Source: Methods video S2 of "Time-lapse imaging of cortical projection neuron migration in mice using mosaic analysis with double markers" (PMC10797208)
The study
A protocol for culturing and filming live mouse brain slices in which sparse neurons are labelled by MADM, correcting local tissue drift with the software Undrift, and tracking the labelled cells.

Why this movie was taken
It is an example recording after Undrift processing; Methods video S1 is the uncorrected counterpart. The tissue is a 300 µm coronal slice from an E16 MADM-11 mouse embryo with Emx1-Cre, kept on a filter insert at 37°C and 5% CO2. Green is GFP, red is tdTomato, and yellow cells carry both. Single panel, confocal, 10x objective; the protocol's example settings are 7 planes 5 µm apart, probably shown here as a projection. Undrift can remove parts of the image edges. The clock runs from 00:00 to 12:05 h over 51 frames, about 15 min apart. Scale bar 50 µm.

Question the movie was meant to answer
After drift correction, how stable is the tissue in the frame, and what do individual labelled cells do over time?

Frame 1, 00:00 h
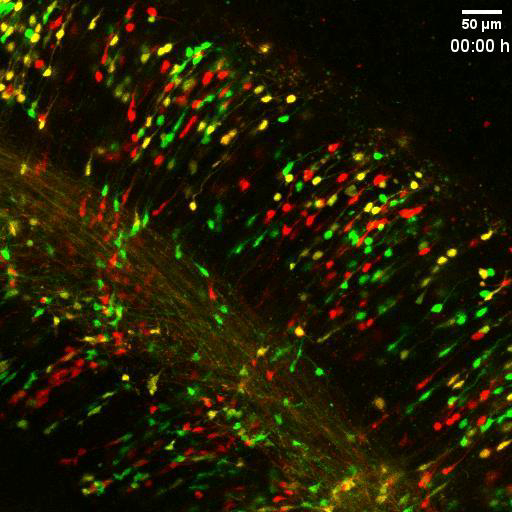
This is the embryonic neocortex wall at E16, when radial glia lining the ventricle are producing mostly upper-layer projection neurons. Newborn neurons normally leave the ventricular and subventricular zones, often pause in a multipolar form in the intermediate zone, then become bipolar and climb radial glial fibres toward the pia, where they settle in the cortical plate. In MADM, Cre-driven exchange between homologous chromosomes in Emx1-lineage progenitors restores the reporters. Segregation after a G2 event can give one GFP and one tdTomato daughter, while other outcomes give cells carrying both, so colour marks recombination history rather than cell type.

At the start, the wall's layers are readable from the labelled cells alone. Elongated, radially aligned cells, probably radial glia and other progenitors, fill the ventricular side. Labelled axons run tangentially through the intermediate zone as a dense fibre band, crossed by a stream of GFP and tdTomato cells. Beyond it, cortical plate neurons stand in radial groups, many extending a process toward the pia, and fine puncta near the surface are probably dendritic tips or glial endings.

The bipolar cells leaving the fibre band look poised to migrate, but one frame cannot show movement. With drift corrected, settled neurons should hold position while migrating somata advance against them.

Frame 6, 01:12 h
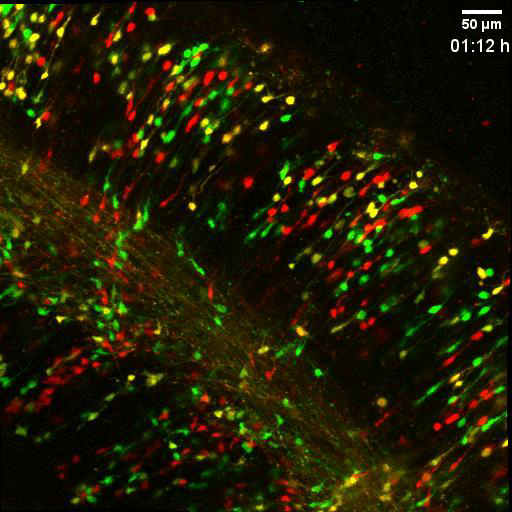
Neurons in the lower cortical plate are now climbing toward the pia, probably by glia-guided locomotion. In that mode, known from other work, the leading process extends first and the nucleus is then pulled after it by microtubule and actomyosin forces. An elongated tdTomato cell advances roughly 45 µm radially, gaining 7–10 µm in nearly every 15 min interval, so this stretch of locomotion shows no long pause. Slender GFP cells on nearby, parallel paths travel only about 10–30 µm, so neighbours differ in pace.

This is cell movement rather than tissue flow, because many rounded neurons higher in the plate stay within a few micrometres of their starting places. The GFP and tdTomato cells inside the fibre band also advance little, so being bipolar there does not yet mean fast migration.

On the ventricular side nearest the cut edge, cells of every label, and a speck of debris with them, shift together roughly 10–15 µm toward the ventricle. A shared motion fits slow spreading of the slice that the correction leaves behind, not directed migration. Within it, one elongated double-labelled cell resolves into two bodies by 00:43 that then move apart, possibly a division, although two overlapping cells separating would look the same.

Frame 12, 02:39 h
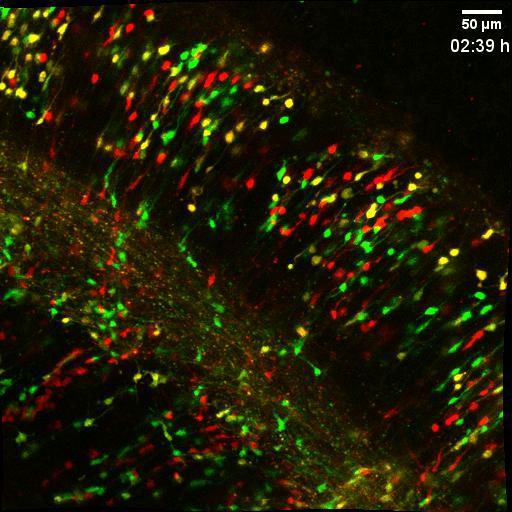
Deep cortical plate neurons keep climbing while settled neurons hold their places, and here the leading process clearly comes before the cell body. A tdTomato neuron just above the fibre band had a long process pointing pia-ward at 01:12. Its soma stays still until 01:27, then moves mainly in two steps, at 01:41 and 02:39, to lie roughly 35 µm farther along that path, consistent with intermittent nuclear translocation into the process. Farther along the plate, a GFP group advances about 25 µm and catches up with rounded neurons that barely shift, so migration and arrest coexist within the same plate.

At the base of the plate, a round double-labelled cell dims at 01:41 and is gone by 01:56 while its neighbours stay sharp and in place. Losing both fluorescent proteins together fits membrane rupture of a dying cell, though no death marker is present.

In the fibre band, the axons lose their smooth, continuous look and become punctate from about 01:30. Beading or fragmentation of axons severed by slicing is plausible; the band keeps nearly its overall brightness and nearby somata stay sharp, so a focus change is less likely, though not excluded. At the band's outer border, one GFP cell stays in place while its thin process along the band becomes clearer, perhaps exploring or laying down an axon rather than locomoting.

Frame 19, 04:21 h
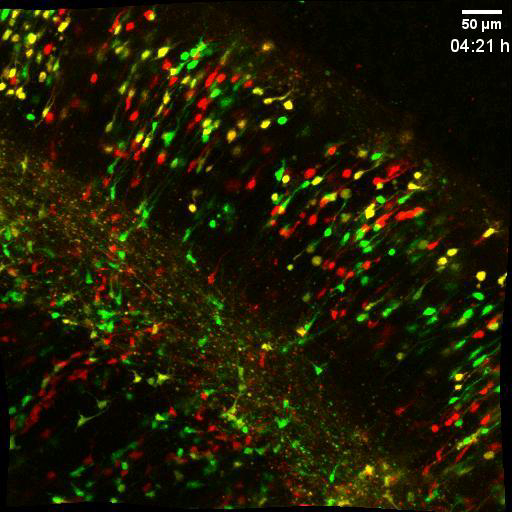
Neurons at the base of the cortical plate are changing shape before they move. A tdTomato neuron at the outer border of the fibre band, compact at 02:39, keeps its soma almost in place while growing a thin process about 30–40 µm toward the pia. This is probably a multipolar-to-bipolar transition or the pause before nuclear translocation. A slender GFP neuron farther along the border advances about 15–20 µm, so nearby cells are at different steps.

The stationary GFP cell nearby instead withdraws its long process and becomes stubby. That weakens the earlier axon suggestion and favours transient exploration. Just above the border, another GFP cell loses its process and becomes spherical by 04:21, with a small bright fragment beside it. This looks more like a dying cell shedding material than a neuron remodelling.

On the ventricular side, double-labelled cells stay near their places while short branches extend and retract, and an elongated GFP cell becomes compact. This fits multipolar remodelling, although focus could contribute. Cells near the cropped margin on the ventricular side still shift toward the ventricle with the warped border, so residual drift is present there. Upper-plate neurons remain within a few micrometres, as expected if settled.

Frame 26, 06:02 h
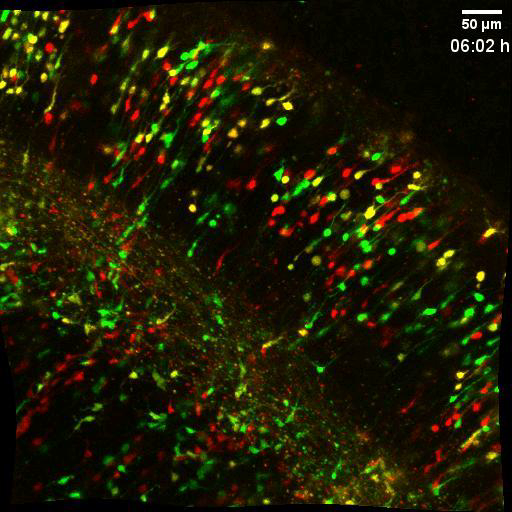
Several neurons at the base of the cortical plate now move from polarising to locomotion. The tdTomato neuron that had grown a pia-ward process advances its soma about 20 µm along that path, supporting the idea that it had paused before nuclear translocation. A neighbouring GFP neuron swings its process toward the pia while its soma advances only about 10 µm, and the GFP neuron ahead of it climbs roughly 25–30 µm.

Near the inner edge of the fibre band, a compact double-labelled cell extends a curved process outward, probably beginning to polarise. The stubby GFP cell at the outer border stays put but forms two short branches, further favouring exploration over axon growth. In the lower plate, a small round GFP cell without processes holds its brightness until 05:04 and is gone by 05:19 beside unmoved neighbours, probably another dying cell that has ruptured.

Deeper, clustered double-labelled cells separate, and one sends a long thin process sideways that later becomes much less visible. Other cells rearrange their branches with little net advance, as expected of multipolar cells. Upper-plate neurons remain nearly fixed, so the climbing at the plate base is not residual drift. That argument does not extend to the ventricular side, where cells still share a slow shift toward the ventricle and only changes of shape and spacing can be trusted.

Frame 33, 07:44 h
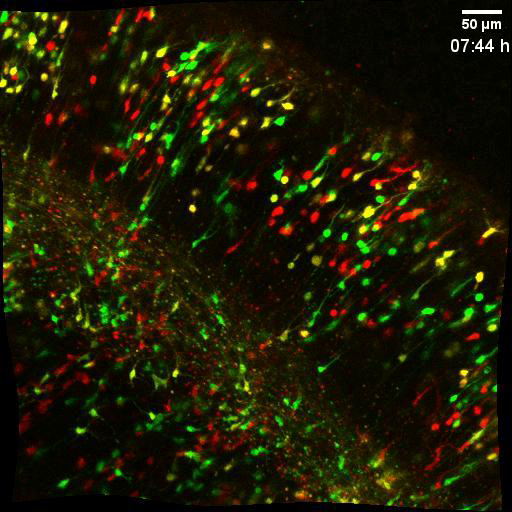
Neurons at the base of the cortical plate continue to polarise, and one clearly chooses a single leading process. The GFP cell at the outer border of the fibre band, which had two short branches at 06:02, now has one process roughly 25–30 µm long aimed at the pia, while its soma has hardly moved. This supports the earlier exploration reading, with a multipolar-to-bipolar transition now probable.

A GFP neuron farther along the plate base extends a forked leading process as its soma advances only about 10 µm, perhaps sampling alternative paths before committing. The tdTomato neuron beside it climbs about 25 µm, and the GFP neuron ahead of the forked one gains about 35 µm, continuing their locomotion. Near the inner edge of the band, the double-labelled cell straightens its curved process and moves its soma about 25 µm into it, so polarisation there has led to translocation.

Two rounded cells vanish abruptly while everything around them stays put. The spherical GFP cell that had a fragment beside it disappears, fragment included, by 06:17, and a large, pale double-labelled cell within the plate disappears by 07:44. Rupture of dying cells explains this better than focus, but no marker confirms it.

Deeper, double-labelled cells round up or grow new branches with little consistent advance, so they still look multipolar. Most upper-plate neurons hold position, and many cells within the band remain slow.

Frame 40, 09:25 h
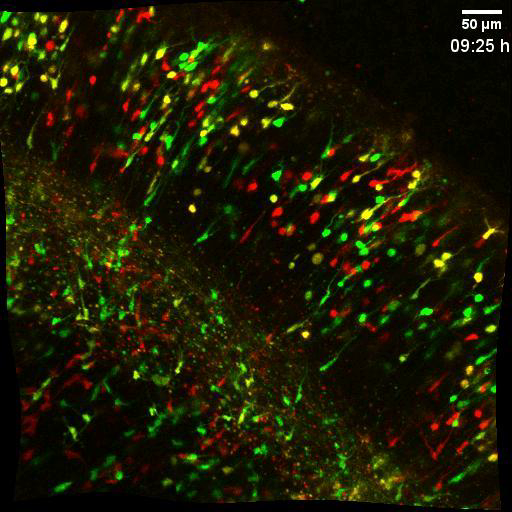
Neurons at the base of the cortical plate show that leading-process growth and soma advance are separate steps. The GFP cell at the outer border of the fibre band roughly doubles its pia-ward process, to about 50 µm, while its soma moves only several micrometres. This strengthens the case for a multipolar-to-bipolar transition, with nuclear translocation still to come. The forked GFP neuron advances about 10–15 µm, and the tdTomato neuron beside it climbs another 25–30 µm.

The fastest cell is the slender GFP neuron ahead of the forked one. It gains about 50 µm in 100 min, sliding past rounded tdTomato neurons that hold their places. Near the marginal zone, another GFP neuron creeps about 15–20 µm outward behind a long leading process, so not every upper-plate cell has settled. Polarisation also appears inside the fibre band, where a GFP cell with short branches grows a thin process about 30 µm outward.

A compact double-labelled cell in the upper plate, bright until 08:42, is half-dimmed at 08:56 and gone soon after, the fifth rounded cell lost in this way and again probably a dying one.

Deeper, a double-labelled cell sprouts several branches and then becomes compact again with little net movement, while a broad branched neighbour withdraws its arms. Both fit multipolar exploration, although focus may exaggerate the retraction.

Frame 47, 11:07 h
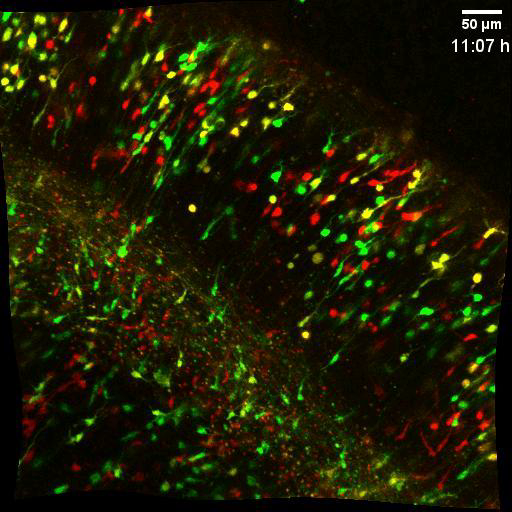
At the base of the cortical plate, polarised neurons are now translocating. The GFP neuron at the outer edge of the fibre band that had built a roughly 50 µm leading process moves its soma about 15–20 µm into it, mostly by 10:09, leaving a thin trailing process. The soma was nearly still while the process grew, so this supports the predicted extension-then-translocation sequence. The tdTomato neuron ahead climbs a further 40 µm to reach rounded neurons, while its forked GFP neighbour advances only 5–10 µm. A slender double-labelled neuron slides past a round one that stays fixed, which argues against residual drift.

The fast GFP climber fares differently. It slows, rounds into a compact body by 10:23 and then stays in place. Normal arrest is possible, but losing the leading process while still short of the settled upper neurons suggests distress.

Inside the band, a GFP cell extends a process about 30 µm toward the pia with little soma movement, probably the same preparatory step. Another shortens its outward process, so polarisation there can be reversible.

Deeper, the paired double-labelled cells extend and redirect thin processes without sustained advance. Nearer the ventricle, a cell shoots out a process of about 45 µm by 10:38 and has largely withdrawn it by 11:07. Such rapid growth and retraction fits multipolar exploration.

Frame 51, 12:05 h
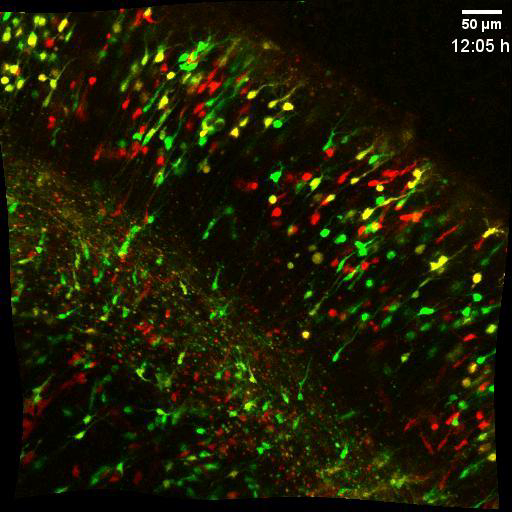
The neurons at the plate base repeat the steps of locomotion. The GFP neuron that had just translocated into its leading process now barely moves its soma while a thin leading process extends roughly 50 µm beyond it. That supports an extend-pull-pause cycle. The slender double-labelled neuron keeps climbing, about 15–20 µm, past its fixed round neighbour. In the outer fibre band, a GFP cell grows a thin pia-ward process with little soma advance.

Two more rounded cells are lost. The GFP climber that had rounded up fades to at most a speck by 11:36, so its arrest was probably the start of death rather than settling. A compact, isolated double-labelled cell below the cortical plate persists until 11:36, then vanishes by 11:50 while its neighbours stay put. Sudden membrane rupture and loss of both fluorescent proteins is the likeliest reading, since it was already rounded and other round cells vanished the same way, but leaving the imaged depth cannot be excluded.

Deeper, the paired double-labelled cells sprout, retract and redirect fine processes with little net movement, still multipolar-like. Upper-plate neurons remain nearly fixed, so drift correction holds in the interior and the movements are the cells' own.

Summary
Newborn neurons in this E16 cortical wall polarise at the fibre band, then climb toward the pia by growing a leading process and moving the soma into it. Throughout, neurons at the base of the cortical plate advanced unevenly between slower or arrested neighbours. One tdTomato neuron left the band's outer border after growing a process by 04:21, and travelled roughly 70 µm by 09:25 and another 40 µm by 11:07. A nearby GFP neuron extended and withdrew processes for hours, kept a single pia-ward one by 07:44, lengthened it by 09:25, translocated by 11:07, then slowed as its process extended again by 12:05. A third, GFP, climbed about 140 µm from the border, rounded up at 10:23 and disappeared by 11:36. It was one of at least seven rounded cells that vanished abruptly, probably by dying. Many upper-plate neurons were already near their final positions and barely moved. Deeper cells remodelled branches with little net advance of their own, probably as multipolar neurons, and their early radial alignment became less orderly. Glia-guided locomotion is inferred, because no fibre contact or cytoskeletal force was imaged.

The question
The movie answers most of this. Interior tissue is stable: bright plate cells shift a median of about 6 µm over 12 h, and about 3 µm between 06:02 and 12:05. In the uncorrected counterpart the plate median is about 13 µm, and toward the lateral edge about 27 µm against 11 µm here, so Undrift removes more than half of the plate's drift. Lower-plate neurons move tens of micrometres past settled ones, so that motion belongs to the cells. The frames at 04:21, 07:44, 09:25 and 11:07 best show polarisation, process growth and translocation. Correction works poorly on the ventricular side near the warped margin, where cells of every label still move roughly 40–55 µm toward the ventricle, as they do before correction; tracks there mix tissue spreading with migration. Depth changes are not corrected visibly, and dense labelling there also limits tracking.

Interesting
1. Axons in the fibre band change from smooth to punctate between about 01:30 and 02:39, and mostly stay so, with only a few continuous fibres visible late. Severed axons may be beading or degenerating; moderately sure, because the band keeps its brightness and nearby cells stay sharp, but a lasting focus shift could contribute. Deeper z-stacks, a calcium reporter, or slices lacking SARM1 would test this.

2. The GFP neuron at the band's outer border stayed almost in place for about 9 h, trying short branches before committing. The border may be a checkpoint where neurons await a guidance cue or glial contact. In published control slices of the same genotype and age, neuron velocity peaks in the lower zone and drops sharply near the border with the upper zone (PMC10939316). The pause is clear, the cause a guess. Labelling radial glia and centrosomes, or blocking reelin signalling, would test it.

3. At least seven rounded cells disappear within one or two frames, at 01:56, 05:19, 06:17, 07:44, about 08:56, 11:36 and 11:50, carrying GFP, or both proteins. Neighbours stay fixed, at least two had lost processes first, and one had a fragment beside it, so death with membrane rupture is likely. Whether slicing, culture or imaging causes it is unknown. A dye that enters dying cells, a caspase reporter, and slices left unilluminated would separate these.

4. Some upper-plate neurons with nearly fixed somata show increasingly clear, branched processes toward the marginal zone, especially at 09:25 and 12:05. They may be starting apical dendrite growth as migration ends. Confidence is low to moderate because focus varies. MAP2 staining afterwards would help.

